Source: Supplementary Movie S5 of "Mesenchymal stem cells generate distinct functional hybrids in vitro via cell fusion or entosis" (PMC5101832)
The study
The authors mix mouse embryonic stem cells (ESCs) with mouse mesenchymal stem cells (MSCs), sort the cells that carry both colours, and use imaging and flow cytometry to study how the two cell types interact.

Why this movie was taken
It is part of the basic description of the double-positive cells; no drug or knock-down is mentioned. ESCs express the histone H2B tagged with mRFP (red) and MSCs express H2B tagged with eGFP (green), so each colour reports histone, and normally chromatin, originating from one cell type. Cells positive for both were sorted by FACS after co-culture, plated on gelatin and filmed live at 37 °C. Left panel: DIC with both fluorescence colours overlaid. Right panel: the same field, fluorescence only. The supplement states one image per minute, though many frames in the file appear to be repeats. The printed clock (hours:minutes) runs from 00:00 to 12:54. Arrows were added by the authors. No scale is given.

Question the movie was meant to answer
In double-positive cells, where are the red and green signals, and what happens to each over time?

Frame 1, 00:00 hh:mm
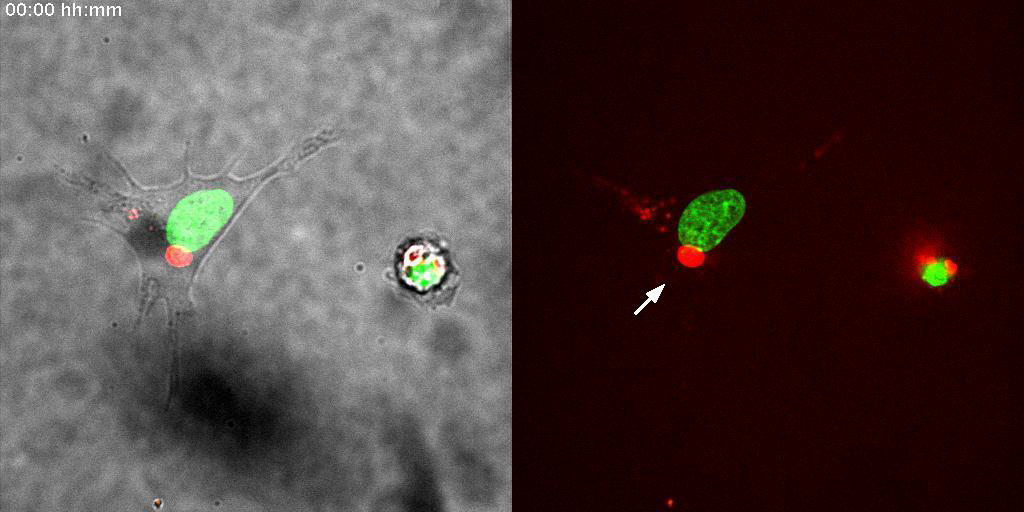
The main cell is a spread, adherent cell with MSC morphology, extending thin protrusions over the gelatin. Its large oval nucleus carries H2B-eGFP in a textured chromatin pattern, as expected of an intact interphase MSC nucleus. Pressed against one end is a smaller, compact, fairly uniform H2B-mRFP body of ESC origin (arrow), and mRFP puncta lie in the cytoplasm on one side and along protrusions. So this cell is double-positive because it holds two separate signals, with no obvious mRFP throughout the MSC chromatin.

H2B normally assembles into nucleosomes, so each label should stay with its chromatin. After cell fusion, the two nuclei would share cytoplasm, and newly made H2B of both kinds could enter both; nuclei might later merge at mitosis. If the MSC instead engulfed an ESC or its fragments, mRFP should remain in a vesicle and be broken down. mRFP tolerates acidic lysosomes better than eGFP, so puncta could be digested ESC material. The compact body and puncta lean toward uptake, but one frame cannot exclude a recent fusion or an ESC remnant stuck to the surface.

The neighbouring cell is rounded, with condensed eGFP beside mRFP patches; it may be dying or poorly attached. The movie will test whether the signals mix, persist or disappear.

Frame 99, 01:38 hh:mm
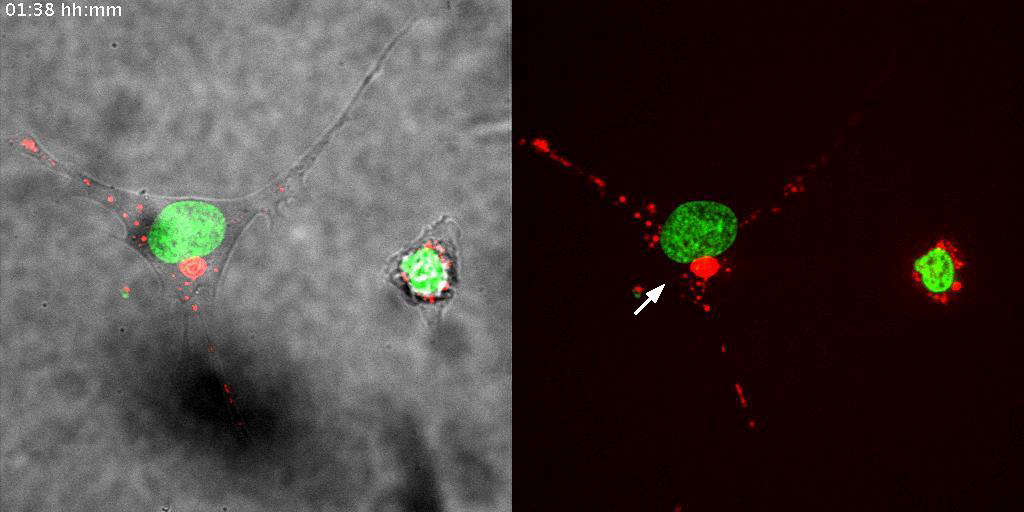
The MSC is polarising into three long arms as it spreads, and its mRFP cargo travels with it while staying separate from its chromatin. Short side protrusions are lost as the main arms extend, and discrete mRFP puncta now line all three. This fits endosomes or lysosomes moving on microtubules, although flattening also brings more of them into focus. The large mRFP body stays against the eGFP nucleus as that nucleus shifts and becomes rounder, so the two are probably held together inside one cell; a loosely stuck surface remnant is less likely. More puncta lie beside the body, but no budding from it is evident. After 98 minutes the MSC nucleus shows no obvious mRFP, which favours enclosed ESC material but is too short to exclude fusion.

The neighbour is recovering rather than dying, correcting my earlier suspicion: its eGFP nucleus enlarges and its edges begin to spread, while mRFP resolves into perinuclear puncta. Signal overlap there comes and goes, suggesting mRFP material passing above or below the nucleus, not lasting chromatin mixing.

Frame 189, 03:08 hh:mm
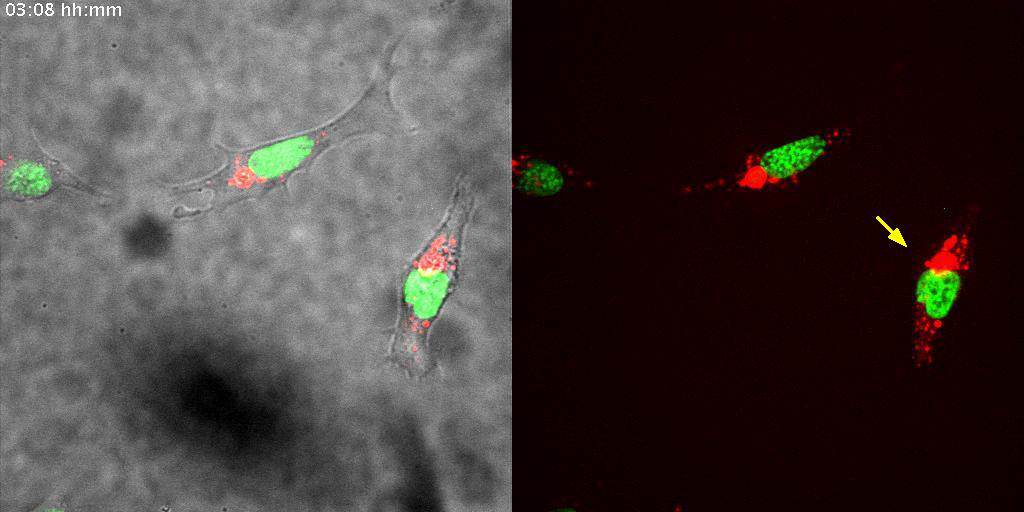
The MSC has divided, and its mRFP body passed through mitosis without joining the chromosomes. By 01:52 the H2B-eGFP chromatin was condensing into threads while the arms withdrew; by 02:08 the cell was round with a compact chromosome plate. Separate daughters with re-formed nuclei were visible by 02:38, then respread and moved apart. Throughout, the mRFP body stayed compact beside the eGFP chromatin. In a fused cell, mitotic cytoplasm should dissolve the ESC nuclear envelope and condense its chromosomes too, so this is strong evidence against an intact ESC nucleus sharing the cytoplasm. A membrane-enclosed remnant probably explains it, though a pyknotic nucleus could also fail to respond. One daughter inherits the whole body and both receive puncta, so division dilutes the cargo unequally.

The neighbour elongates, and its large mRFP mass, overlapping the nucleus for about an hour, now lies mostly beside it, supporting passage over or under the nucleus rather than mixing. The first cell's earlier shape changes, which I called polarisation, shortly preceded mitosis.

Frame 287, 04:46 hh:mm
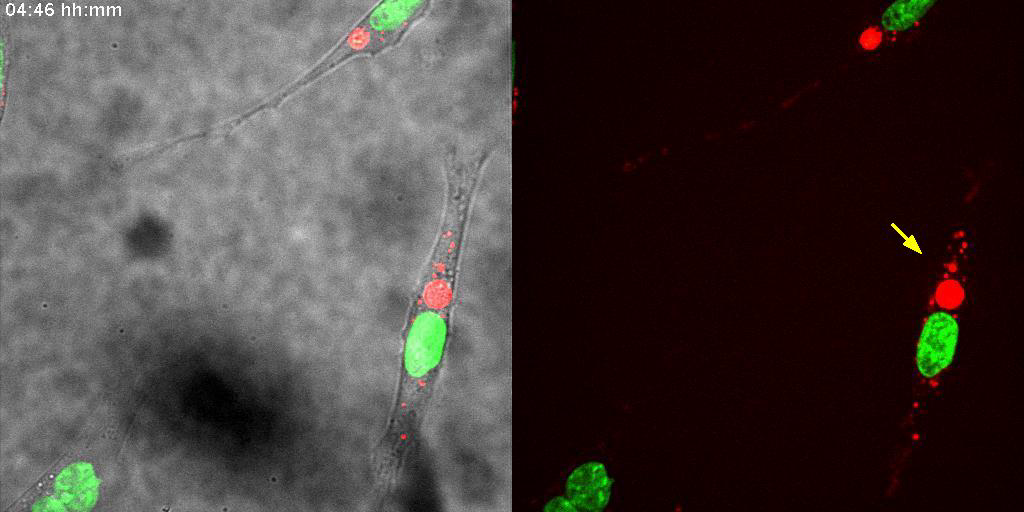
Both mRFP-carrying cells are elongating, and their ESC material is consolidating into round bodies that stay outside the H2B-eGFP chromatin. In the neighbour, the overlap with the nucleus disappears by 03:24 and leaves no visible mRFP in the chromatin. Its irregular mass is largely round by about 03:40, while its indented nucleus becomes a smooth oval. A knob at the sphere's forward edge comes and goes until about 04:38, with puncta just beyond it. A large phagolysosome would probably look like this while vesicles join it or separate from it. Entotic vacuoles, which enclose an engulfed cell, are known to clear dead inner cells by such fusion and fission (PMC7822940), but these frames cannot tell the direction. Puncta thin out near the nucleus and string along both arms, consistent with vesicle transport in a stretching cell.

The daughter that inherited the body migrates away, trailing a long tail with faint puncta. Its body follows behind the nucleus, and a gap opens between them by about 03:40, so my earlier idea that they are held together needs loosening: they share a cell but need not be attached. Neither body visibly gains eGFP, again favouring enclosure over shared cytoplasm, though bright mRFP could mask a weak signal or slow degradation.

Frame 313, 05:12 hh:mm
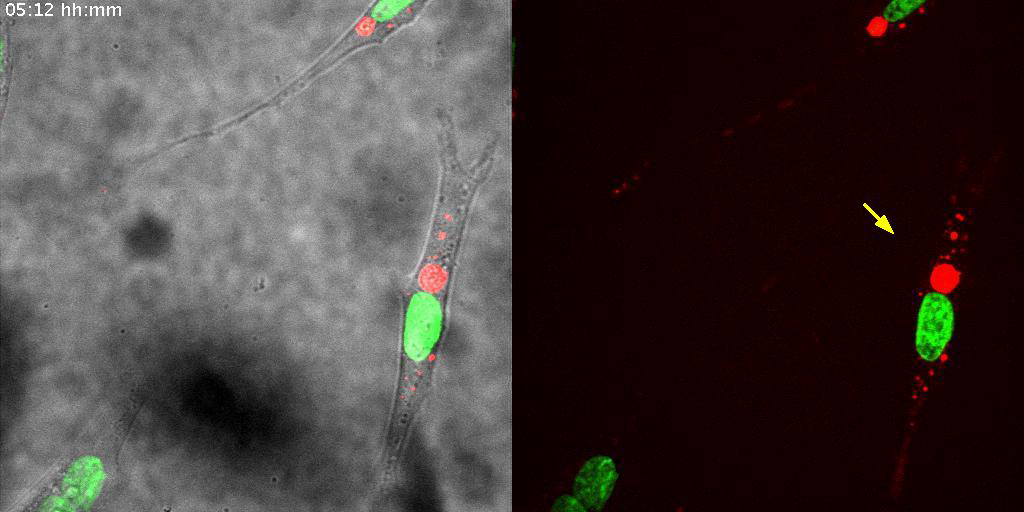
The spindle-shaped MSC is now advancing toward its forked end, carrying its ESC material along without visibly mixing it into its own chromatin. Two prongs lengthen at that end, probably by actin-driven protrusion, while the H2B-eGFP nucleus and the H2B-mRFP sphere shift toward it together. The sphere keeps its size and stays just ahead of the nucleus.

The small mRFP puncta are far more mobile. They gather and scatter within minutes in the leading arm, and behind the nucleus the outlying ones give way to a group closer in. That fits endosomes or lysosomes moving both ways on microtubules, with dynein probably drawing the rear ones inward, although individual puncta cannot be traced with certainty. Clusters that form and disperse need not be vesicles fusing.

In the migrating daughter, the body catches up and narrows its gap from the nucleus, so that separation was not permanent. The MSC chromatin still shows no evident mRFP in either cell.

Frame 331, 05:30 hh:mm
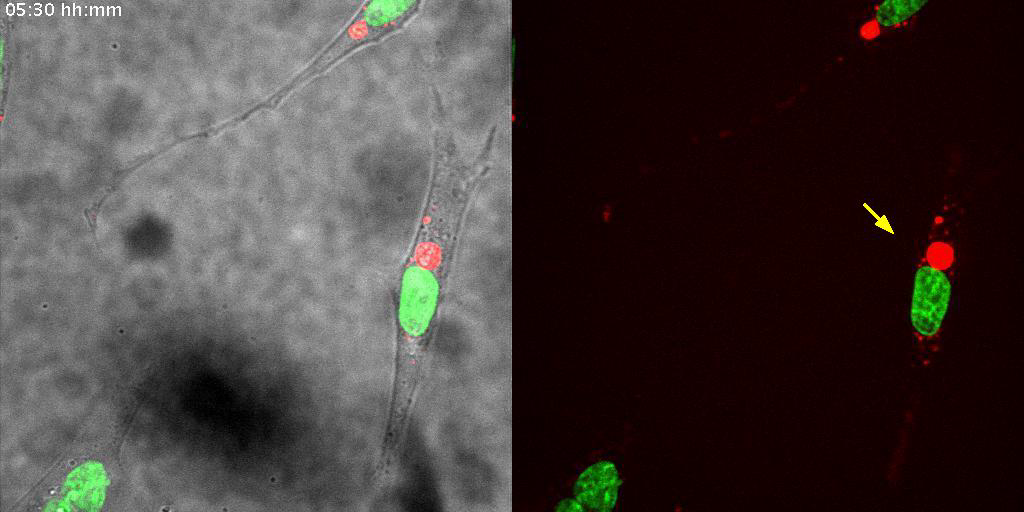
The spindle-shaped MSC keeps moving toward its forked end, and its nucleus and ESC-derived sphere advance together while the two prongs lengthen and spread apart. The H2B-mRFP sphere stays just ahead of the nucleus at nearly the same size; its diameter falls by no more than about 3%, so any loss over 18 minutes is too small to call. Actin-driven protrusion in front and actomyosin tension on the nucleus probably power this advance, with the sphere carried along as cargo.

The puncta still move independently of the sphere. In the leading arm a bright one lies near the sphere, then one appears well up the arm at 05:20, and one is lower down again by 05:24, consistent with two-way vesicle transport. Behind the nucleus, the spread-out puncta draw in to its rear edge, which could be inward, dynein-driven movement.

The migrating daughter has stalled: its nucleus and mRFP body drift slightly back toward the tail. The tail tip now extends and curves, and its mRFP puncta shift outward with it, so this end may be protruding again rather than simply trailing.

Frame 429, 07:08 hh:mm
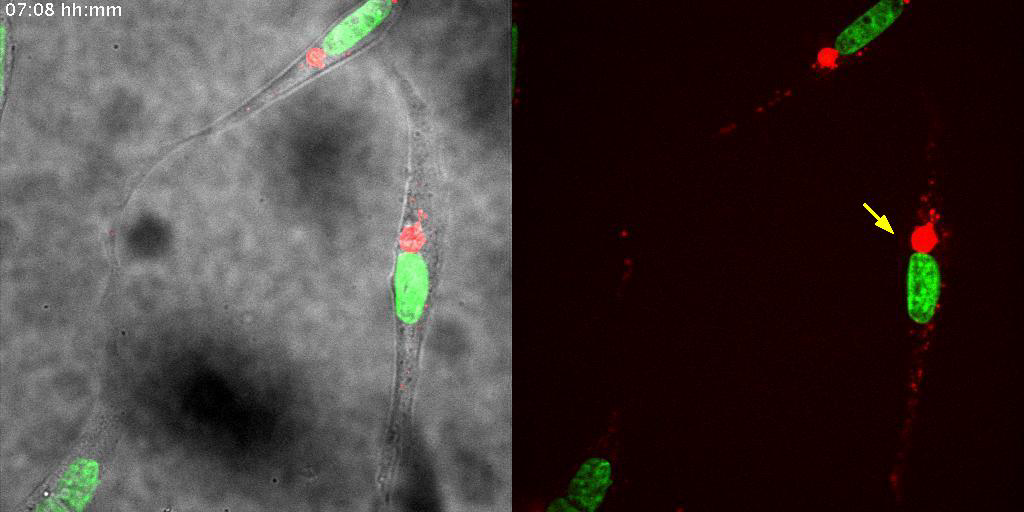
The migrating daughter has reversed. Its nucleus and ESC-derived body both travel toward the former tail, while the tail tip lengthens toward the cell below and may reach its process by 07:08. mRFP puncta shift outward in that arm, so the old tail is now probably the protruding front.

The spindle-shaped MSC loses its side prong by about 06:20 and keeps a single leading arm, which bends toward the daughter. Its nucleus and sphere advance until about 06:36, then stall. Contact between the cells could explain this, but arms that merely overlap would look similar.

The ESC-derived sphere is probably being broken down. Knobs and a cluster of puncta appear at its forward edge from about 06:14 and persist to 07:08, and its diameter falls about 5%, or roughly 15% in volume if it stays spherical. Dead inner cells are known to be cleared from entotic vacuoles by fusion and fission, with the vacuole shrinking as digested cargo is redistributed (PMC7822940). Budding would fit, but docking vesicles would look alike and no separation can be followed. Puncta now line the rear arm far from the nucleus, so the inward drift I attributed to dynein was not sustained. Neither nucleus shows evident mRFP in its chromatin.

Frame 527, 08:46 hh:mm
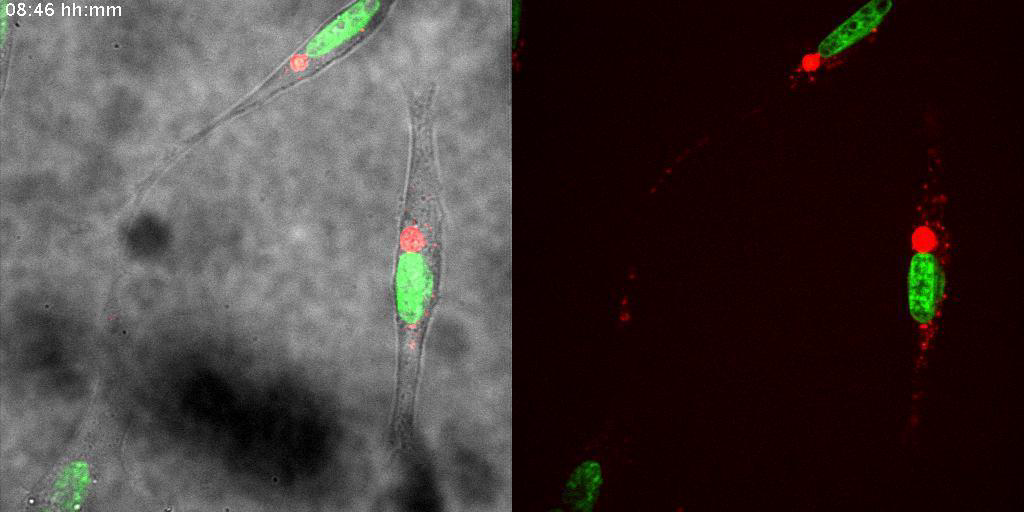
The spindle-shaped MSC is withdrawing from the daughter. Its leading arm loses the bend toward that cell by about 07:40 and shrinks to a short forked tip, while the rear arm also shortens. Contact inhibition of locomotion could explain the front's retreat, but shortening at both ends suggests a broader rise in contractility or weaker adhesion. Its chromatin remains in interphase, so mitotic rounding has not begun.

The ESC-derived sphere becomes smoother but keeps shrinking: the knobs are mostly gone by 07:56, and its diameter falls by about 6%, or some 15-20% in volume. This fits continued digestion or export of its contents, although gradual bleaching could exaggerate a change judged from fluorescence alone. Puncta now gather on both sides of the nucleus, as expected if sphere material is passing into other endosomes or lysosomes, but none is seen to leave the sphere. The nucleus has a dim eGFP strip on one flank, perhaps a fold or an out-of-focus lobe.

The daughter creeps on toward its former tail, its nucleus narrowing and its H2B-mRFP body leading, with puncta farther along the process. Its body also becomes smaller. Neither nucleus gains evident mRFP, so segregation persists while the enclosed material declines.

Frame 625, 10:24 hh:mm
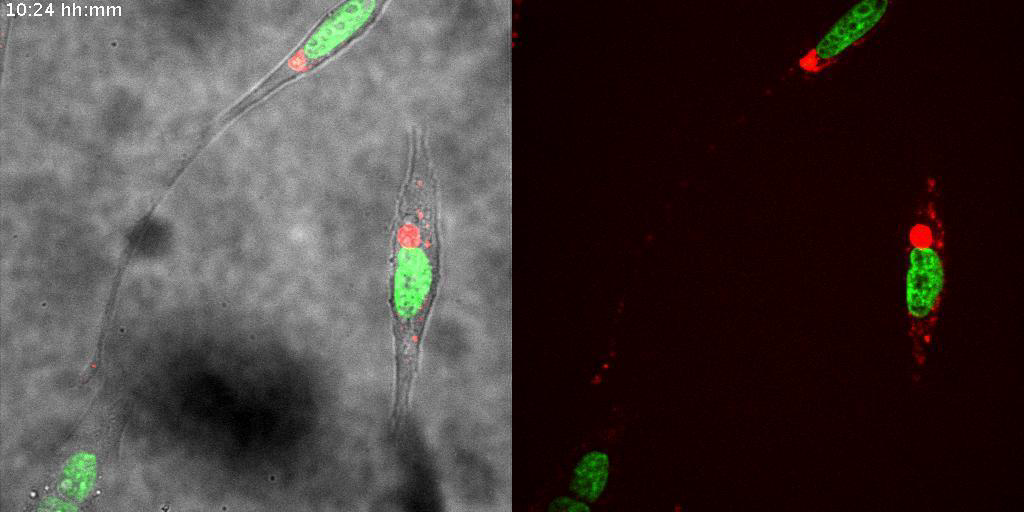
The spindle-shaped MSC continues its slow retraction: its leading tip draws back, its mRFP puncta pull in from both arms toward the cell centre, and its nucleus becomes slightly broader. Falling tension along the cell probably allows this nuclear shape change. The dim eGFP strip merges into the nuclear outline by about 09:20, so it was probably a fold or lobe of the same nucleus. A similar retraction preceded the earlier division, but the chromatin has not condensed. The ESC-derived sphere stays separate and loses a little more size, about 4% in diameter, continuing its slow decline. A clear, unlabelled vacuole appears at its forward edge by 09:52, perhaps an endosome or lysosome, with no sign that the two fuse.

The daughter has largely stalled. Its long process straightens, suggesting tension against an attached tip, while puncta appear progressively closer to that tip, consistent with outward transport. Its mRFP body is also slightly smaller and looks less round by 10:24, with puncta crowded around it; one frame cannot show fragmentation. Neither nucleus shows evident mRFP incorporation.

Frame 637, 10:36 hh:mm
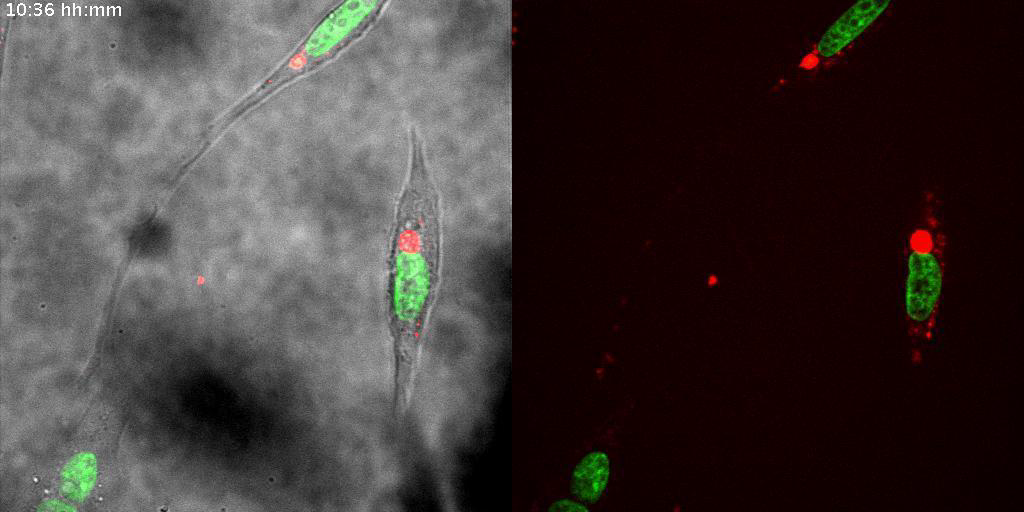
The spindle-shaped MSC's nucleus changes abruptly: between about 10:28 and 10:36 its H2B-eGFP dims by roughly a third, the interior clears and a rim stands out, while the daughter's nucleus hardly changes. Chromatin moving to the nuclear edge could be an early sign of damage. This cell's nucleus tilting or lifting out of focus could look similar, since its puncta also blur. The cell's forked leading tip narrows to a point and nucleus and sphere settle slightly rearward together, as if the front has little active protrusion left. The ESC-derived sphere stays compact and slightly smaller, with the clear vacuole beside it and no sign of fusion.

The daughter's ESC-derived body remains a single compact object, so the less round outline at 10:24 was probably puncta crowded against it rather than fragmentation. A short row of H2B-mRFP puncta in the adjoining process thins and re-forms within minutes, consistent with endosomes or lysosomes moving to and from the perinuclear region, although focus also affects which are visible. No punctum is seen detaching, so they cannot be called buds.

The mRFP particle lying between the cells appears only at 10:36 with no cell around it, so it is probably drifting debris of uncertain origin, not cargo seen being expelled. Neither MSC nucleus shows evident mRFP.

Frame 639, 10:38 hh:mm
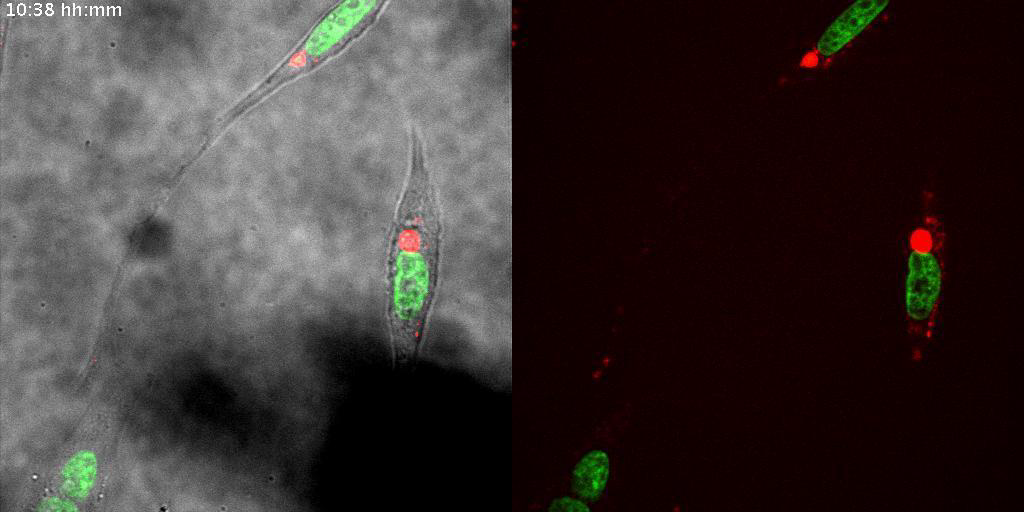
Both MSCs are essentially unchanged over these two minutes, and each still keeps its ESC-derived material outside its own chromatin. In the spindle-shaped cell, the H2B-eGFP nucleus keeps its dim, hollowed look with a brighter rim, so that change has lasted beyond a single frame, although its cause is still open. The H2B-mRFP sphere stays against the end of this nucleus, with no evident mRFP inside it. Only the small puncta shift: one now lies close to the clear vacuole ahead of the sphere. Both are probably endosomal or lysosomal compartments, but this closeness does not show fusion. The rear arm has not retracted; an out-of-focus shadow simply hides it in DIC.

In the daughter, the puncta next to its mRFP body become sparser again while a few remain far down the process, consistent with continued short-range vesicle movement or small focus changes. The body itself persists.

The isolated mRFP particle between the cells is already gone, supporting the earlier reading of drifting debris; neither cell is seen taking it up.

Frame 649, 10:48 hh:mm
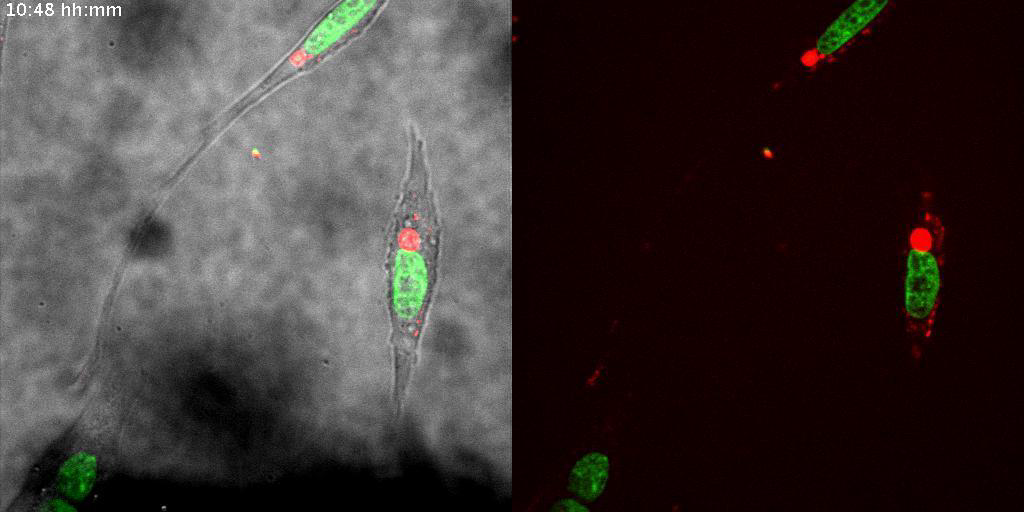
Both MSCs go on holding their ESC material outside their own chromatin. In the daughter, a pair of H2B-mRFP puncta appears just ahead of the large body by 10:40, and puncta then lie progressively farther along the process through 10:46. This fits outward transport of endosomes or lysosomes on microtubules, although their identity from frame to frame is uncertain and the body loses no visible volume over these minutes.

The spindle-shaped cell barely moves, and its sphere keeps its size against the nucleus, whose H2B-eGFP stays dim and rim-like while the daughter's is unchanged. A chromatin change confined to this cell is likelier than a field-wide focus shift, though a local tilt remains possible. Small clear vacuoles become visible beside the sphere and behind the nucleus by 10:48, perhaps endolysosomes, or existing ones coming into focus. Together with the altered nucleus they may mean the cell is becoming unwell. As the shadow withdraws, the rear arm proves intact and tapering.

Free debris passes again, at 10:44 and 10:48, now carrying both red-channel and eGFP-channel signal. It may come from a dead double-positive cell or be autofluorescent. Neither cell is seen taking it up or releasing it.

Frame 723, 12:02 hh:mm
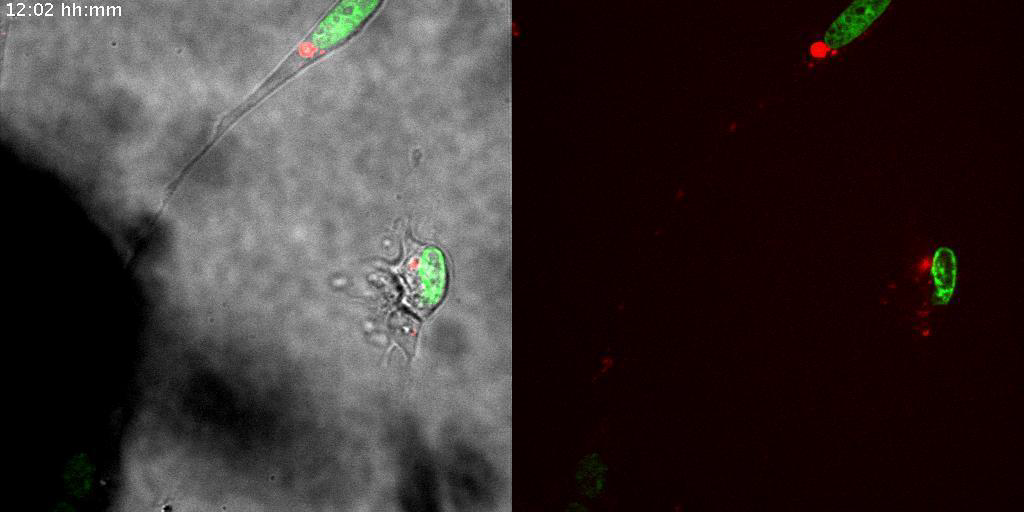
The spindle-shaped MSC is probably dying by apoptosis. Blebs appear by 10:52, and by 11:00 both arms have collapsed and the cell has rounded, leaving a small remnant near its former leading tip. Blebs then persist and spread from one side through 12:02, as expected when actomyosin contraction pushes membrane off the cortex. Its H2B-eGFP rim, already visible before the collapse, becomes brighter and more uneven while the nucleus shrinks by about a third in area, resembling early apoptotic condensation. The earlier mitosis formed a plate within minutes; none appears here in an hour, so mitotic rounding is unlikely. The slow retraction I linked to contact or impending division may have been early decline, although its cause is unknown.

The ESC-derived sphere is squeezed flat against the nucleus by 10:56 and nearly lost from view at 11:00-11:04. It is compact again by about 11:12, at roughly two-thirds of its former diameter, so the collapse did not simply burst it. It then fades to a small irregular patch by 12:02. Gradual degradation or leakage could explain this, and rounding could also lift it out of focus. Even now, no evident mRFP enters the chromatin.

The daughter survives with its compact body, and its puncta still travel along the long process, so carrying ESC material is not immediately lethal.

